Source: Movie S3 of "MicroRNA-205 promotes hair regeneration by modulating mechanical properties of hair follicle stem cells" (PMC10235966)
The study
The authors image hair follicles in the skin of living, anaesthetised mice by multiphoton microscopy. They follow two neighbouring stem and progenitor cell compartments, the bulge (hair follicle stem cells, HF-SCs) and the hair germ (HG) below it, during rest (telogen) and at the start of new hair growth (anagen), and study the mechanical properties of their cells.

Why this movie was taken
Most of the live imaging used a nuclear label (H2b-GFP); this movie views a telogen follicle with a cell-membrane label instead. The mouse is an E-cadherin-CFP knock-in with no other treatment stated; green shows E-cadherin, an adherens junction protein on the membrane of epithelial cells. Single panel, 3D view. The red dotted line is fixed and outlines the HF-SC and HG compartments; the yellow dotted line and green arrowheads mark the bottom of the HG over time. The printed clock runs from 0 to 4 h; there are 24 frames, so about 10 min apart if evenly spaced. Scale bar 10 µm.

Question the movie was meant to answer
Over four hours in a resting follicle, how do the size, shape and position of the bulge and the hair germ behave, if they change at all?

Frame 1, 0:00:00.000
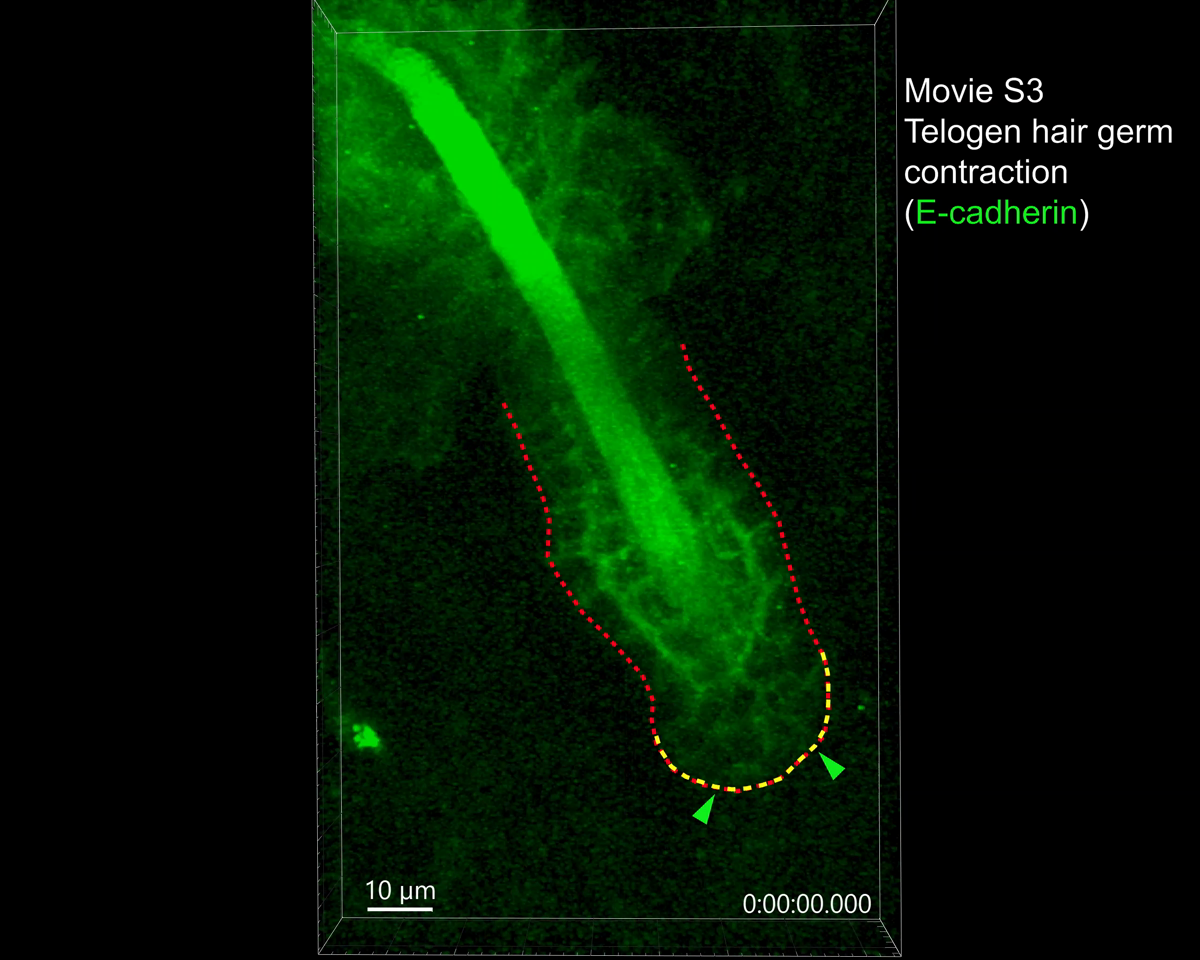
The follicle is at rest: a club hair sits anchored in the bulge, and below it the hair germ forms a short, rounded cap, roughly 25 µm wide, with no downgrowth. The bulge's stem cells surround the club end and hold the hair in place. The germ's progenitors normally divide first when anagen approaches, a few days before bulge cells (PMC7214459), prompted by the dermal papilla, which should lie just beneath them but is mesenchymal and so unlabelled here.

E-cadherin joins neighbouring epithelial cells and couples their actomyosin cortices, so its reporter traces the borders through which they pull on one another. Those borders form a clear mesh around the club base, probably including the inner bulge layer, and become fainter in the germ. Germ progenitors are P-cadherin positive (PMC7214459), and in embryonic hair placodes P-cadherin rises as E-cadherin falls (PMC12768271). A similar balance in the resting germ could explain the faintness, though signal loss with depth could too. The intense shaft is probably keratin autofluorescence, as a dead hair has no junctions. The lobe beside the upper shaft is probably sebaceous gland.

The experiment asks whether quiescent compartments are also mechanically still. The germ's lower edge matches the fixed outline by definition at time zero; if germ cells contract, that edge should draw toward the bulge while the bulge and club hair hold position.

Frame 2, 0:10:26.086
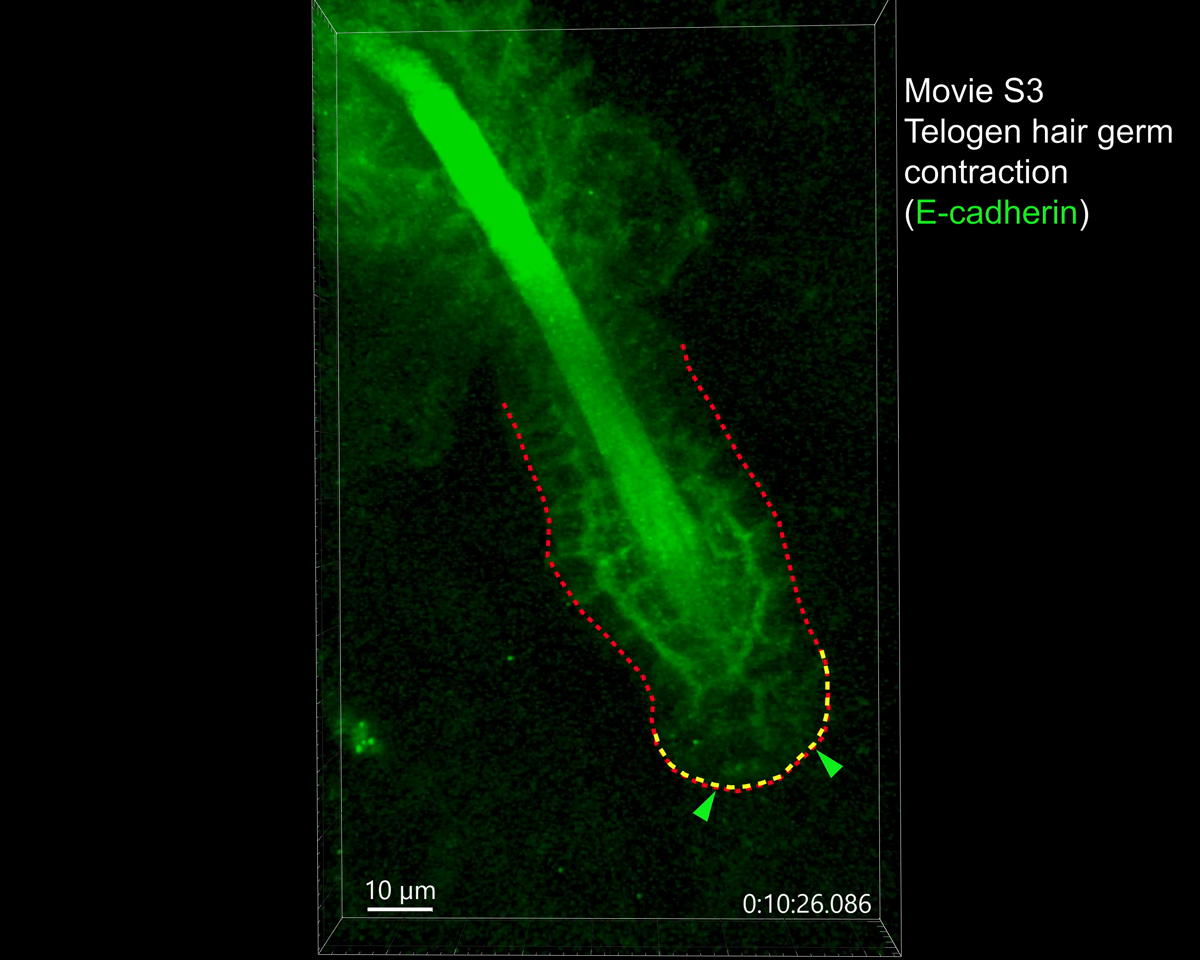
The germ may be just starting to draw toward the bulge, but the movement is too small to call. Its marked lower edge lies about 0.3 µm above the fixed outline, and a small E-cadherin-positive patch just inside the germ's tip has moved by no more than about 0.4 µm, close to the error of following so dim a signal. The club hair and the junction mesh around its base have not moved visibly, so there is no sign of the whole follicle shifting. If the displacement continues, it would point to shortening within the germ; actomyosin pulling through cell junctions is one possible cause.

The E-cadherin borders keep their arrangement. Short ones run outward from the inner mesh to the bulge margin at both times and probably separate the outer stem cells, which supports reading the mesh as the inner bulge layer. They offer landmarks for judging whether the bulge really stays still.

Outside the follicle, a compact bright body now appears as separate granules, perhaps an autofluorescent dermal cell.

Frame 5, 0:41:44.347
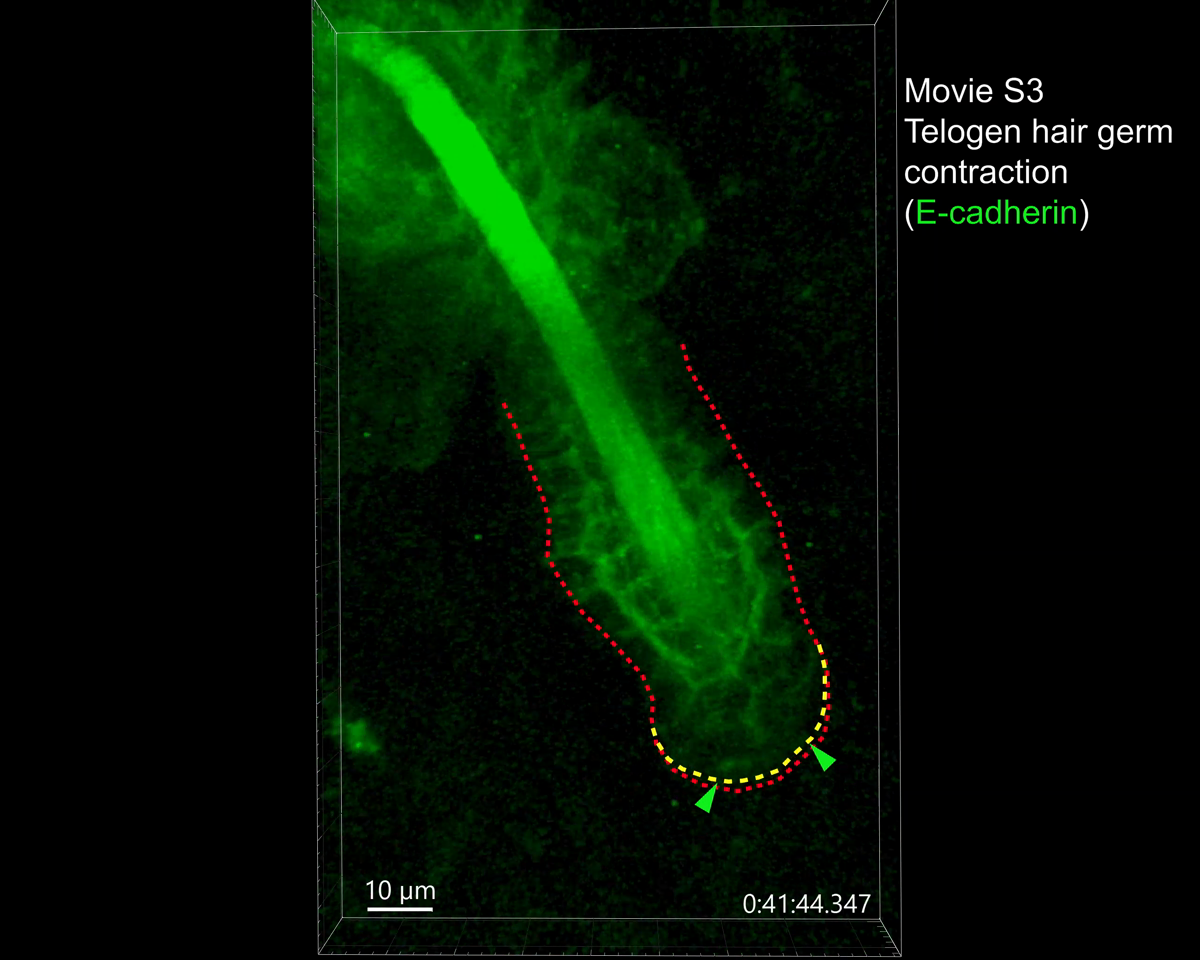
The hair germ is shortening toward the bulge, and the displacement now looks real. The E-cadherin patch just inside its tip has moved about 1 µm toward the bulge since the last note, independently of the drawn edge, whose constant shape and equal steps cannot give the timing. Movement falls off up the follicle: borders in the upper germ shift about 0.6 µm, the base of the bulge mesh about 0.4 µm, and the bulge higher along the club at most about 0.3 µm. The change is therefore greatest in the germ and does not come from the whole follicle drifting.

The germ does not bulge sideways as it shortens; borders on one flank are drawn inward by a little under 1 µm and the tip leans toward the other flank. Simple flattening in this plane would widen it, so the germ may be extending in depth or losing a little volume. A rate near 2 µm per hour would suit slow actomyosin tension pulling through junctions that remain intact, although neither myosin nor force is seen here. The unlabelled dermal papilla pressing from below, or a slight tilt of the germ, could also shift the tip. Quiescence in the cell cycle therefore need not mean mechanical stillness.

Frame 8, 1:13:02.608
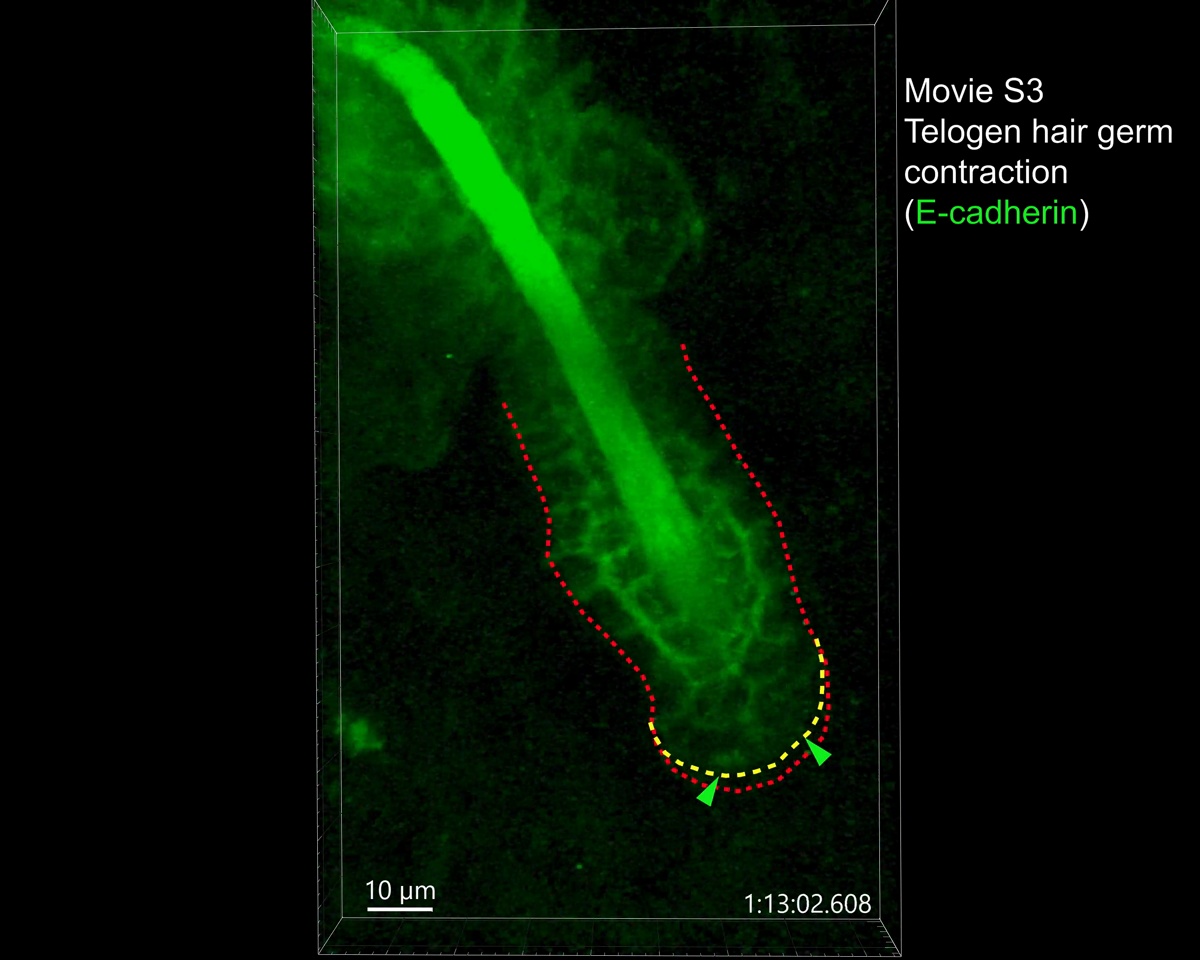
The germ keeps shortening toward the bulge at its earlier pace. The E-cadherin patch inside its tip travels a further 1.1 µm, to about 2.3 µm from its starting place, without reversing between ten-minute samples. Breathing and pulse are far too fast to produce such a slow one-way movement, so it fits sustained contraction better, though drift in depth or pressure from the unlabelled papilla remains possible. Measured from the base of the bulge mesh, the germ has lost roughly a tenth of its length.

The shortening is graded: upper germ borders have moved about 1 µm in all, less than half as far as the tip, so strain is spread through the germ. It is also uneven across it, because one flank stays drawn in by under 1 µm and the tip leans about 1 µm away from that flank. Tension, or the resistance around the germ, may differ between sides.

The bulge's E-cadherin mesh keeps its recognisable cell borders, its base having risen only about 0.5 µm since the start, and no gaps open between it and the germ. The cells therefore appear to stay coupled while the germ deforms. The bulge, wrapped around its club hair, may act as the firmer anchor, but stiffness is not measured here.

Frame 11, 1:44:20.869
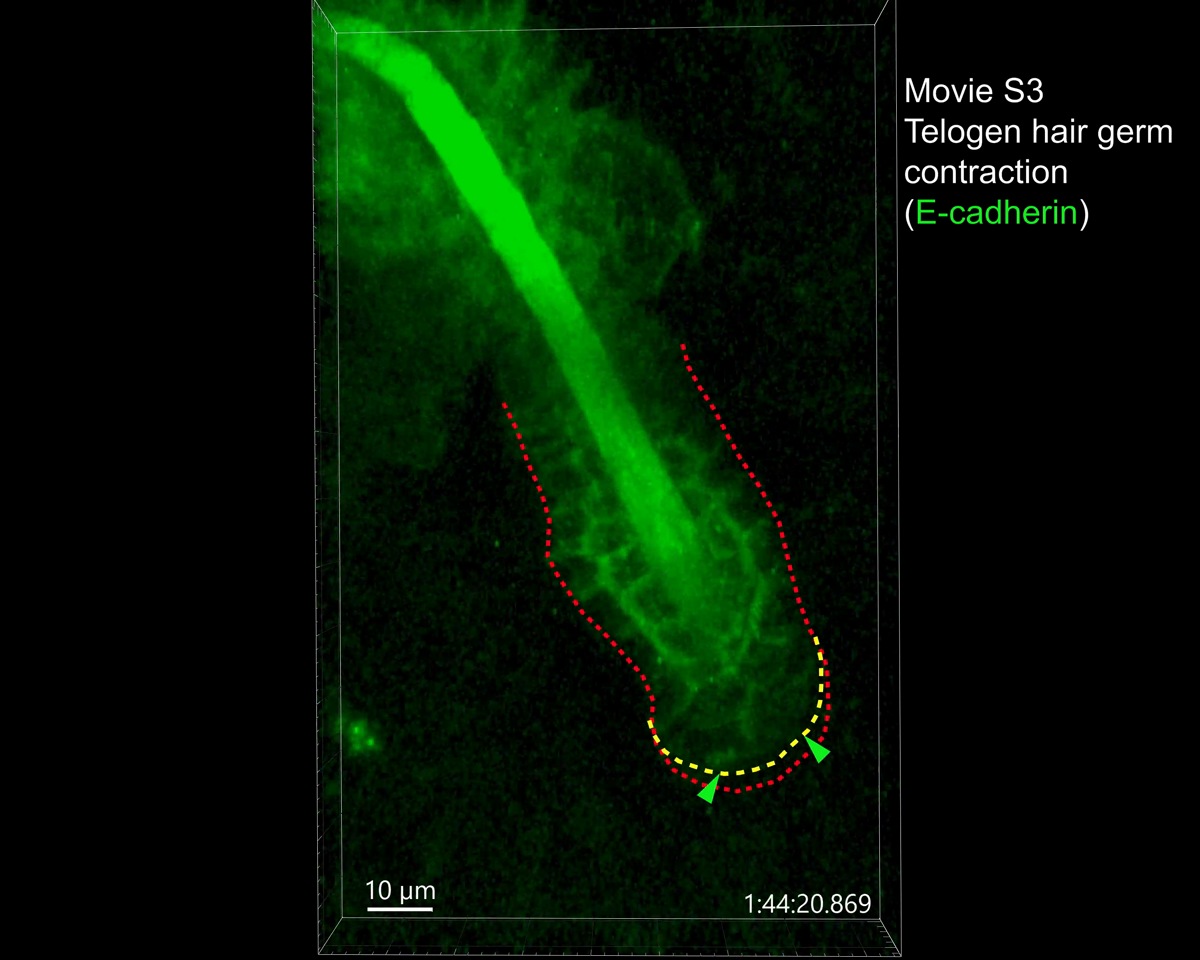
The hair germ is still shortening, but at roughly half its earlier pace. The E-cadherin patch inside its tip moves a further 0.5 to 0.7 µm toward the bulge, reaching nearly 3 µm from its starting place, a rate of about 1 to 1.3 µm per hour compared with about 2 before. The drawn edge gains only about 0.3 µm and makes the germ look nearly still; the germ's own borders do not support that. Nothing recoils.

Slowing could mean that contractile tension is increasingly balanced by resistance from compressed germ cells, the basement membrane or the unlabelled papilla. Contraction could also be weakening while the cells continue to yield slowly; a later return of the tip would favour fading tension.

Upper germ borders barely advance, so most of the new shortening lies in the lower germ, whose tip also leans slightly further to one side. The E-cadherin mesh around the club keeps the same recognisable cells and position, and the granular body in the dermis stays put. Lateral tissue drift is therefore an unlikely cause. The bulge still shows no comparable shortening.

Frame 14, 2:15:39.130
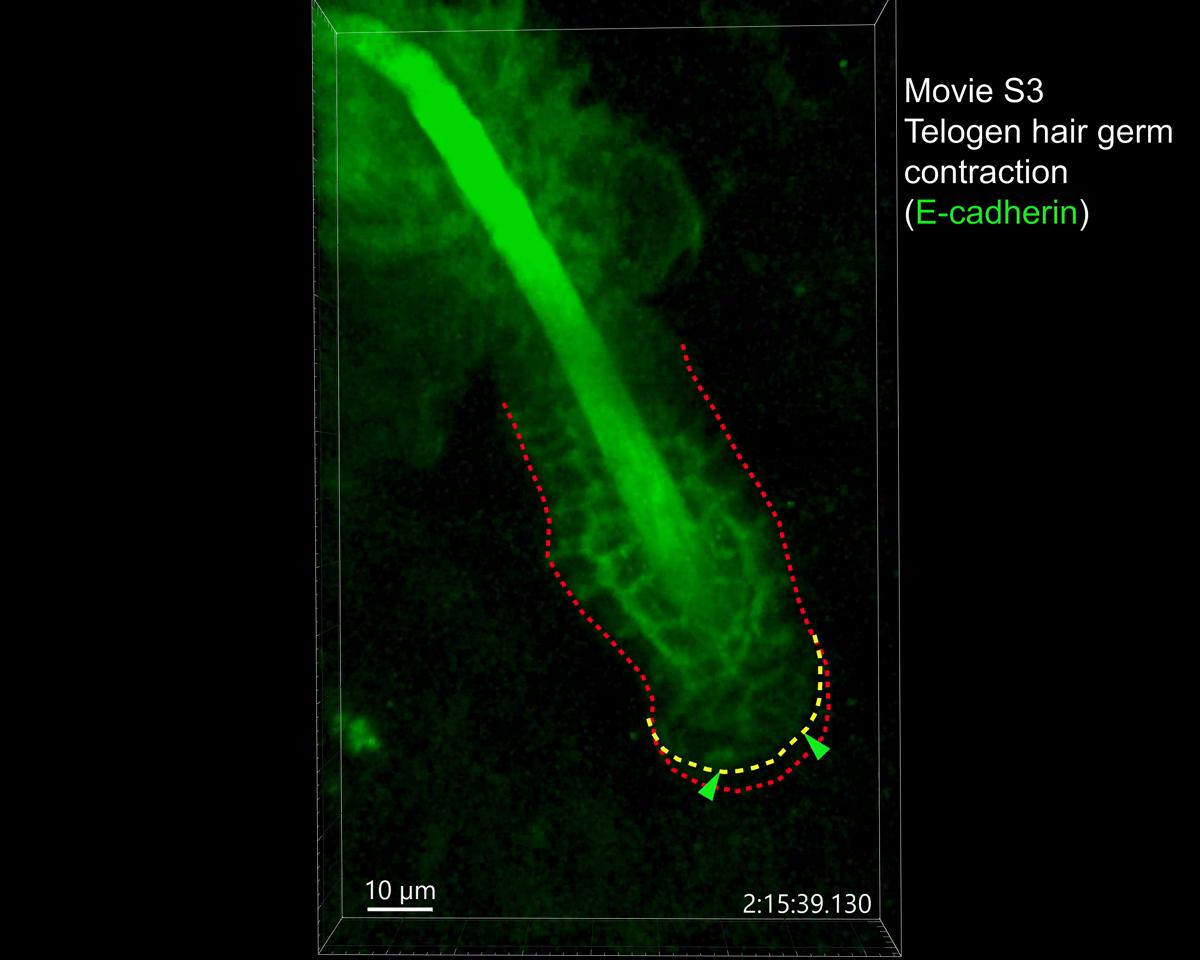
The hair germ creeps slightly shorter, more slowly again. The E-cadherin patch inside its tip gains about 0.2 to 0.3 µm in half an hour, to a little over 3 µm from its starting place, and does not recoil. Successive half hours have therefore brought about 1.1, 0.6 and now 0.3 µm, a gradual deceleration. That would suit viscous, remodelling cells under tension that is meeting more resistance or fading; in other epithelia junctions and cortex can remodel over tens of minutes, but no remodelling is resolved here.

Faint E-cadherin borders run below the club toward the germ's lower edge, continuous with the bulge mesh, as they have in earlier frames. The two compartments therefore remain physically linked as the germ shortens.

The sebaceous lobe changes from a speckled interior to a smoother one with a crisp rim, and the upper bulge shifts by a few tenths of a micrometre on one side. A small change in depth or tilt higher in the follicle is likelier than gland remodelling, which keeps tilt among the possible contributors. The bulge mesh keeps its arrangement and shows no comparable shortening.

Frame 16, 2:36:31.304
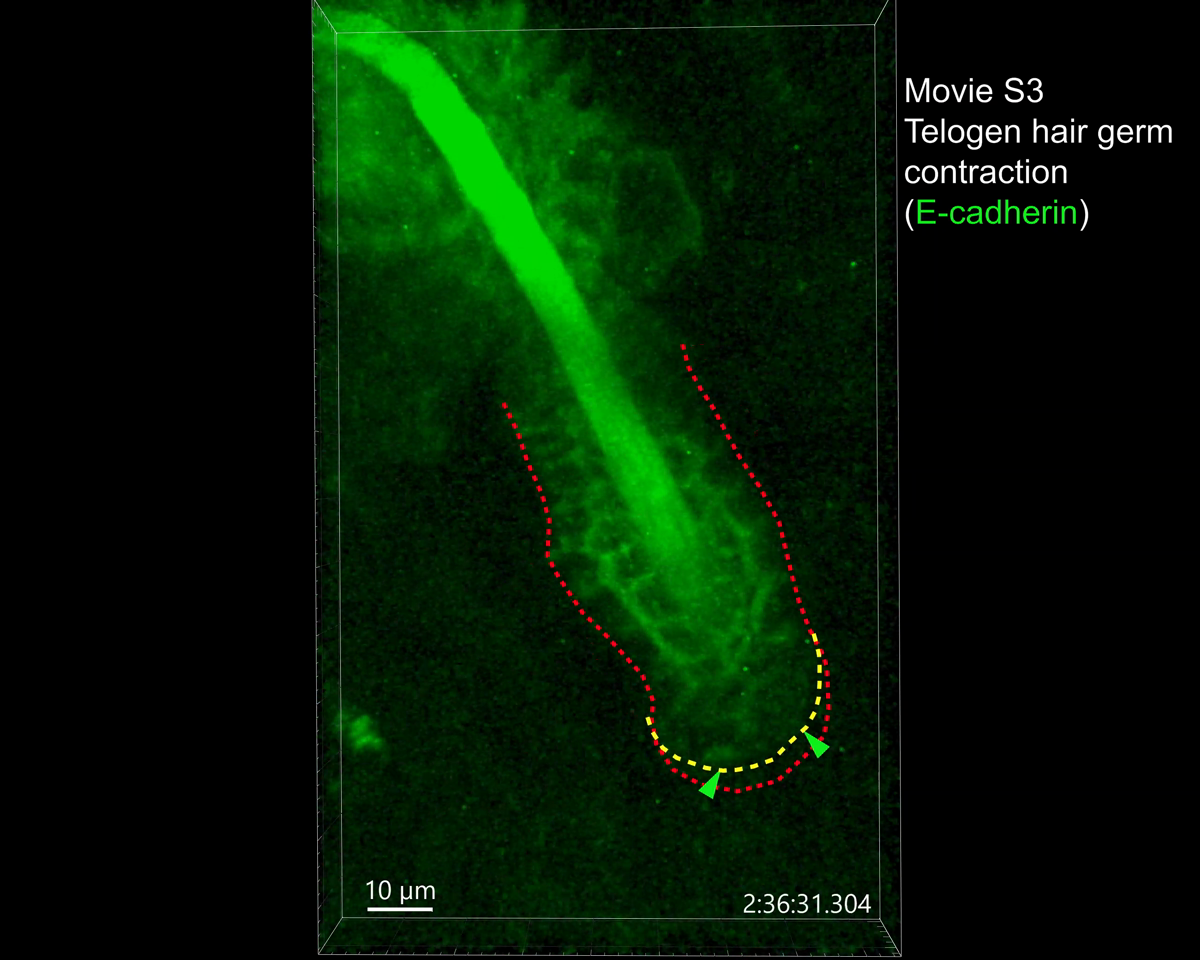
The hair germ creeps a little further toward the bulge. The E-cadherin patch inside its tip gains about 0.3 to 0.4 µm in twenty minutes, slightly more than the tracking error, and lies about 3.5 µm from its starting place. The germ has therefore not yet settled, and there is still no recoil. Continued tension against resistance and slow yielding of remodelling cells both remain possible, since this view measures neither force nor stiffness.

E-cadherin borders in the germ and bulge keep their contrast and can be followed cell by cell, although a uniform rise in background makes the view hazier. The haze covers the dermis too, so it says nothing about the junctions: they remain intact as far as this view can tell, with no gap between bulge and germ.

The mesh base rises by only about 0.1 to 0.2 µm, so most of the tip's movement is still shortening within the germ. The bulge cells keep their places around the club, with no comparable shortening.

